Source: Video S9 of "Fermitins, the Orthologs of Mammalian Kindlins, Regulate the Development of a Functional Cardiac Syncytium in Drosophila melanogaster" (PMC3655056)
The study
The authors alter the expression of Fermitin 1 and Fermitin 2, the fly orthologs of the vertebrate integrin-binding protein Kindlin-2, by RNAi in cardiomyocytes or with a Fit1 deletion. They then examine the structure and movement of the adult heart, a tube of paired cardiomyocytes in the abdomen.

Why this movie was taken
It is the w1118 control for a set comparing four genotypes. Female flies, 5-7 days old, were opened from the ventral side in artificial haemolymph to expose the heart, which lines the dorsal cuticle, and filmed over body segments A2 and A3. This is the original greyscale video, not the frame-subtracted 'movement movie' made from it. There is no fluorescent marker; contrast comes from transmitted light. Single panel, no labels. About 10 s in 300 frames (about 30 frames per second). Scale and anterior-posterior orientation are not given for this movie.

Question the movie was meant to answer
How does the heart of a control fly move over time, how far do its walls travel, and how does movement compare between different regions of the field?

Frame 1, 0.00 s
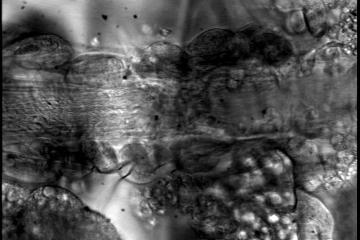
The heart of this control fly is a tube of paired cardiomyocytes suspended beneath the dorsal cuticle, here crossing the field between two rows of large, rounded cells, most likely pericardial nephrocytes. Droplet-filled fat body lies against one side. Fine lengthwise striations over part of the tube are probably the ventral longitudinal muscle, which covers the heart on the side facing the lens; the cardiomyocytes' own myofibrils are known to run mainly around the tube, so their shortening narrows the lumen.

In flies generally, the beat is myogenic: calcium entry and release drive contraction, calcium removal allows relaxation, and the stretched matrix and alary muscles help reopen the tube. Integrin adhesions, which Fermitins support, link myofibrils to that matrix and to neighbouring cells. With Fermitins intact, this w1118 heart sets the baseline for how far the walls travel, how regularly, and how evenly across A2 and A3.

At this moment the tube looks broad, and one wall shows as a thin, fairly straight line beside the fat body, while the other edge is harder to trace among the nephrocytes. An open lumen would suit relaxation, but one still frame cannot separate diastole from early contraction; the coming wall movement must decide.

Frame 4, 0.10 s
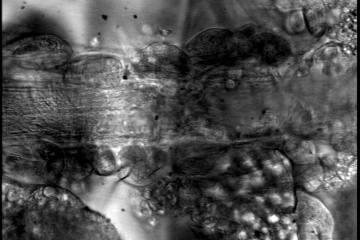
The heart is still filling: one wall drifts slowly outward, far too little and too slowly for a full stroke. The wall beside the fat body and the cells along it move away from the lumen by about 3% of the tube's width over 0.1 s, steadily in one direction. The opposite edge stays where it is, so the tube is widening slightly from one side. A small round cell there and the dark nephrocytes slide a little along the heart's axis, toward the striated stretch.

A one-sided, slowing drift fits late relaxation, as calcium is cleared and stretched matrix and alary muscles pull the cardiomyocytes open. The axial slide could be the last part of the same recoil, or contraction in a neighbouring stretch towing this one. The nephrocytes moving with the heart suggest that they are mechanically coupled to it, probably through shared matrix. The striations also change in clarity, so some motion is probably toward or away from the lens.

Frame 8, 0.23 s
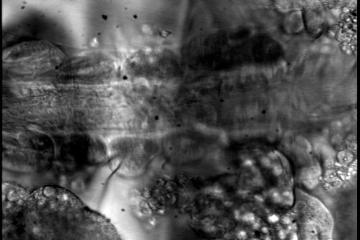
The heart now contracts, so the open tube of the first frames was in diastole and the small outward drift at 0.10 s fits late filling. The tube stays almost still until about 0.17 s, then shortens abruptly. By 0.23 s the wall beside the fat body has moved clearly inward, and nephrocytes on both sides are drawn toward the lumen.

The stretch with the clearest striations moves first: its tissue is smeared by fast motion at 0.20 s, while the nephrocytes and wall at the fat-body end have barely moved. One frame later that end is moving inward too. Contraction therefore probably spreads along the tube within a few hundredths of a second, presumably as depolarisation passes between coupled cardiomyocytes and calcium engages their circular myofibrils.

Several nephrocytes also slide along the axis toward the stretch that moved first, so they are probably towed through shared matrix. Focus shifts make the exact narrowing uncertain.

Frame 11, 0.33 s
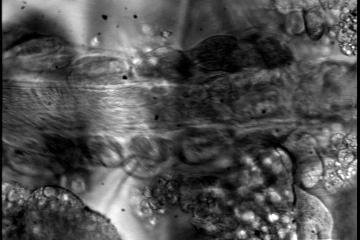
The heart passes peak shortening and begins to let go, starting at the end that contracted first. Up to about 0.27 s the fat-body end is still finishing its stroke, with the wall and adjacent nephrocytes drawn a little further in and then sharpening as they slow, while the striated end has already stopped. This supports a short conduction delay along the tube.

From 0.27 to 0.33 s most of the nephrocytes slide toward the fat-body end. They do more than undo their earlier tow: the dark nephrocytes go about as far past their resting places as they had been pulled short of them. By 0.33 s the striations at the far end fan outward, and the nephrocytes there, opposite the fat body, have regained about half of their inward travel, whereas the fat-body end stays narrow. Calcium removal is probably further along in the first-activated cardiomyocytes, letting stretched matrix recoil. The overshoot suggests a tug-of-war: the fat-body stretch, still contracted, probably pulls the slackening striated stretch and its nephrocytes toward itself. Faint curved lines now crossing the striations could be circular myofibrils.

Focus shifts could account for part of the fanning, but relaxation at the striated end has clearly begun.

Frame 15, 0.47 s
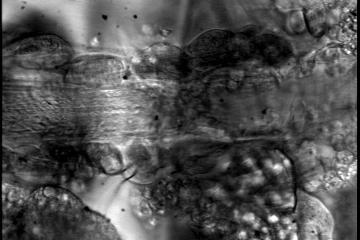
The heart reopens, and relaxation now reaches the fat-body end. That stretch stays narrow at 0.33 s, its wall starts to yield by 0.37 s, and most of its outward travel is over by 0.43 s, with little more by 0.47 s. The dark nephrocytes opposite move outward too, so the tube is widening, not just shifting. Relaxation thus follows the same order as contraction. Along the nephrocyte row opposite the fat body, the fat-body stretch lags by about 0.07 s at release but only about 0.03 s at onset; the side beside the fat body shows less of this. The fat-body stretch may therefore hold its contraction longer, perhaps because its cardiomyocytes clear calcium more slowly.

The quick release that then slows suggests elastic recoil of stretched matrix and alary muscles as crossbridges detach. The nephrocytes reach their furthest slide toward the fat-body end at about 0.37 s, then slip back toward the striated end as the fat-body stretch opens, supporting the idea that the later-contracting stretch had been pulling on them.

The fat-body stretch now looks smoother inside, consistent with an opening lumen, though focus also changed. Fine transverse lines there are probably circular myofibrils. From first shortening to near-full reopening, this beat takes roughly 0.3 s.

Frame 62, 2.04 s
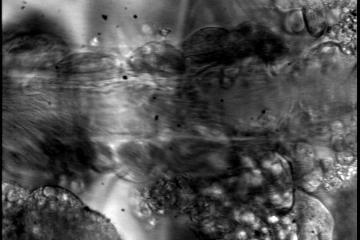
The heart repeats the same beat several times and, at 2.04 s, begins another contraction. The striated stretch and its flanking nephrocytes are smeared by motion while the fat-body wall is still near its open position, just as at 1.57 s. That gives a period of about 0.47 s (roughly 2 beats per second), and four such periods lead back to the first onset near 0.20 s, so the rhythm looks regular over these beats.

Within the latest beat, the tube is narrowed by 1.64 s, with both walls drawn inward. The striated end has largely reopened by 1.74 s, the fat-body end by about 1.81-1.87 s. After that the nephrocytes opposite the fat body move very little, while cells beside the fat body creep outward by a few percent of the tube's width until about 1.94 s. This supports the earlier order of activation and release.

Recoil is not identical on the two sides. The row opposite the fat body returns to within about 2% of the tube's width each time, but cells beside the fat-body end come to rest 3-9% further out than before the first beat, by an amount that varies between beats. Filling, or slow pull from alary muscle or neighbouring tissue, could set that position. The pause probably reflects low calcium while pacemaker cells, perhaps outside the field, depolarise toward threshold, and it gives the lumen time to fill.

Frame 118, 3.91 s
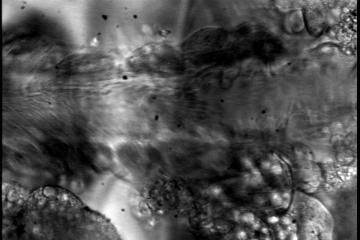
The heart keeps its rhythm, but for one beat its resting position changes sharply on the side opposite the fat body. As the tube relaxes from about 2.2 s, the nephrocyte row there moves outward past its usual place instead of stopping. One cell beside the striated stretch goes furthest, by about a tenth of the tube's width; its neighbours and the heart edge go less far, and gaps open between them. The row holds there through the pause, then the next contraction, from about 2.5 s, draws it back. The side beside the fat body shows no matching displacement, so the heart is pulled open from one side rather than carried across. An alary muscle or body-wall muscle attached there probably tugged it. In pupae, loss of alary muscles stops the lumen opening without altering rhythm (PMC10744189), and here too the beat continues on time.

Three full beats lead from 2.04 s to the onset near 3.44 s, and another begins at 3.91 s, so the period remains about 0.47 s. After the tug, the row returns to its usual place on every beat, with no lasting stretch.

In the latest beat, both walls are drawn well inward by 3.51 s, by very roughly a fifth to a quarter of the tube's width mid-field. At 3.61 s the striated end has largely reopened while the fat-body end is still narrow; that end follows by about 3.68-3.75 s. The repeated lag favours conduction from a stable pacemaker, probably beyond the striated end.

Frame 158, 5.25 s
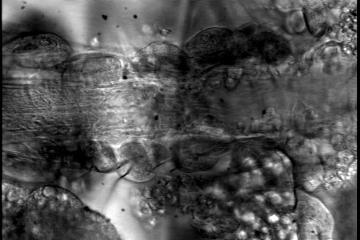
The heart is in diastole at 5.25 s, but on the side beside the fat body it has not reopened to its usual resting place for two beats. From the relaxation near 4.5 s, the cells along that side stop short, nearer the lumen by up to about a tenth of the tube's width at the fat-body end and less beside the striated stretch. They hold that place at 4.78 s and again at 5.25 s, while the opposite row lies within about 2% of its usual position. Each contraction still draws the shifted cells inward by at least the usual distance, so the resting position has changed, not the stroke. Slow pull from alary, ventral or body-wall muscle, or pressure from neighbouring tissue, could do this; slower relaxation on that side alone is also possible.

In the latest beat, the striated stretch smears with motion at 4.88 s while the fat-body stretch is still open. Both are narrow by 4.95 s. At 5.02 s the striated end is already moving again while the fat-body end stays narrow; that end reopens through 5.08 s and is nearly still from 5.15 s. The interval before this beat is about 0.51 s, slightly longer than the usual 0.47 s.

Opposite the fat body, nephrocytes beside the fat-body stretch travel about twice as far inward as those beside the striated stretch; on the fat-body side the two are similar. While narrow, the fat-body wall shows several lengthwise lines, perhaps slackened matrix or ventral muscle folding. Crosswise streaks at 5.08 s could be motion smear, so only lines persisting at rest support circular myofibrils.

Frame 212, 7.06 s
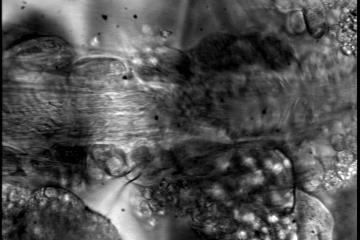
The heart keeps its rhythm, and at 7.06 s it is finishing another relaxation. The striated stretch begins to smear at 6.82 s while the fat-body stretch is still open. That onset is about fourteen periods after the first near 0.20 s, so the period still averages 0.47 s, although the two intervals after about 4.84 s, spanning the shifted rest, ran near 0.50-0.51 s. Both stretches are narrow by 6.96 s. At 6.99 s the striated end fans outward first, and the fat-body wall has largely followed by 7.06 s, matching its position one beat earlier at 6.59 s.

The side beside the fat body has recovered its usual resting place. The contraction that begins near 5.4 s ends the shifted state: in the relaxation that follows, the cells there travel further out, and from then on they rest up to about a tenth of the tube's width further from the lumen than at 5.25 s, beat after beat. The opposite row changes by only about 2%. Recovery within one relaxation suggests that whatever held that side inward let go quickly, rather than a slow drift or lasting stretch.

Relaxation is not quite over when the walls reopen: in the preceding beat, striations soften and nephrocyte outlines sharpen until about 6.66 s, and cells beside the fat body keep creeping outward late in each pause, probably as the tube fills or settles in depth.

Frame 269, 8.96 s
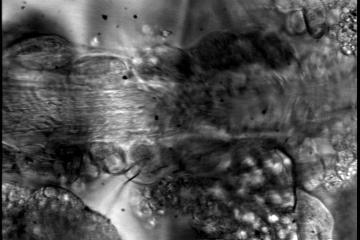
The heart holds its rhythm and stroke, and at 8.96 s its fat-body stretch is finishing another reopening. The striated stretch and its nephrocytes begin to smear near 8.73 s, four periods after the 6.82 s onset and eighteen after the first, so the pacemaker shows no lasting drift from about 0.47-0.48 s. Contraction is quick: both stretches are narrow by 8.83 s. The striated end is releasing by 8.90 s while the fat-body end stays drawn in, then largely opens by 8.96 s.

The inward shift beside the fat body has come and gone again. After the contraction near 7.76 s, the cells on that side reopen late and stop short, by up to about a tenth of the tube's width at the fat-body end, and they do so for two beats. The relaxation under way at 8.96 s has already carried them close to where they were at 7.06 s. The opposite row barely changes. A second episode of the same size and length suggests an intermittent pull or push on that side rather than failing recoil.

Filling also has two phases. After the fast recoil, the fat-body stretch keeps creeping open between about 8.5 and 8.65 s, its edges separating by a few percent of tube width as its internal detail sharpens. The same creep occurs in unshifted beats, so it is not only recovery from the shift. Residual calcium removal, slow matrix recoil or haemolymph inflow could each drive it, though settling in depth may contribute.

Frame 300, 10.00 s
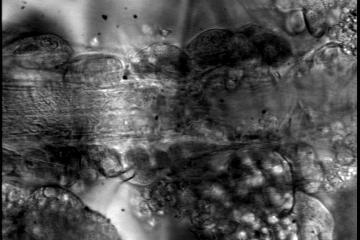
The heart completes two more cycles and ends the recording filling again, in step with the first beat. The striated stretch begins to smear near 9.63 s, twenty periods after the first onset, so the pacemaker has held about 0.47 s on average, with single beats differing by a few hundredths of a second. By 9.70 s the dark nephrocytes have been towed toward that stretch; by 9.77 s, with the tube narrow, they are sliding back, and they pass their resting places before the fat-body end opens. At 9.83 s the striated end is sharp and reopening while the fat-body end stays drawn in, then largely opens by 9.90 s. Slower widening and sharpening follow to 10.00 s, supporting two-phase filling.

The lengthwise lines at 9.77 s coincide with axial smearing of the nephrocytes, so the folding suggested at 5.25 s may partly be motion.

Cells beside the fat body again rest in their outer position after both beats, and walls and nephrocytes at 10.00 s nearly match 9.53 s. This control heart therefore beats regularly with a steady stroke, but its resting position can be displaced on either side for a beat or two. Activation and release start in the striated stretch, while travel is larger in the fat-body stretch, chiefly on the side opposite the fat body. Intact adhesions probably help transmit that force, though this movie alone cannot test it.

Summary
This control heart is a tube of cardiomyocytes flanked by probable pericardial nephrocytes. It works by repeated shortening and elastic recoil, presumably driven by calcium cycling and restored by matrix and alary muscles. The tube is open at 0.00 s, widens slightly on its fat-body side by 0.10 s and contracts from about 0.20 s. The striated stretch moves first and the fat-body stretch about 0.03 s later. Release follows the same order: at 0.33 s the striated end is reopening while the fat-body end is still narrow, and that end is largely open by about 0.47 s. Each contraction draws nephrocytes inward and tows them along the axis, first one way and then the other.

The recording holds 21 beats with no skipped or extra ones, a mean period of 0.47 s (about 2.1 Hz) and a spread of about 0.02 s. Resting position is less constant than rhythm. The row opposite the fat body sits outward for one beat, about 2.2–2.5 s. Cells beside the fat body rest nearer the lumen for two beats at about 4.5–5.4 s and again at about 7.9–8.7 s, and they start the movie in a similar place. Both sides return within one beat.

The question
The movie answers this partly. Timing is clear: onsets near 0.20, 2.04, 3.91, 6.82 and 9.63 s show a regular rhythm. Wall travel is only relative, because no scale is given. The tube narrows by roughly a fifth mid-field and just over a quarter in the fat-body stretch, judged by its outer edges. The side beside the fat body moves most, its cells travelling about 14–15% of tube width in both stretches. On the opposite side, nephrocytes travel about 10% beside the fat-body stretch but only about 4% beside the striated stretch. That is the clearest regional difference in amplitude, though overlying ventral muscle and focus changes limit it. The regional difference in timing is firmer, since the striated stretch leads at onset and at release. One control cannot show what Fermitins contribute.

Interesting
1. Resting position shifts on either side while the beat continues: outward once opposite the fat body, by up to a tenth of tube width, and inward for two beats at a time beside it. Intervals around the 4.5–5.4 s episode run near 0.50–0.51 s, but the second episode shows no clear slowing, so a link to rhythm is uncertain. Slow contraction of alary, ventral or body-wall muscle, or movement of neighbouring tissue, could pull the heart. I am confident of the shifts but not of their cause. Loss of alary muscles in pupae impairs lumen opening without altering rhythm (PMC10744189), which makes them good candidates. Longer recordings with labelled muscles, or with alary muscles cut, would test this.

2. Contraction and release both start in the striated stretch. This probably reflects conduction from a pacemaker beyond it. Opposite the fat body, the lag at release (about 0.06 s) is about twice that at onset, so the fat-body stretch may stay contracted longer. I am fairly confident of the order, less so of the mechanism, because towing and depth motion could contribute. Calcium imaging along the tube at higher frame rate, with orientation recorded, would test it.

3. Nephrocytes slide toward the striated stretch as it contracts, then overshoot toward the fat-body end as it releases, by a similar distance, before settling. Two stretches pulling in turn on shared matrix would explain this, and the movement might stir haemolymph around the cells. The back-and-forth slide is clear; the link and function are guesses. Labelling Pericardin or severing the matrix locally, then tracking nephrocytes, would test the link; tracer uptake in paced and arrested hearts would test the function.

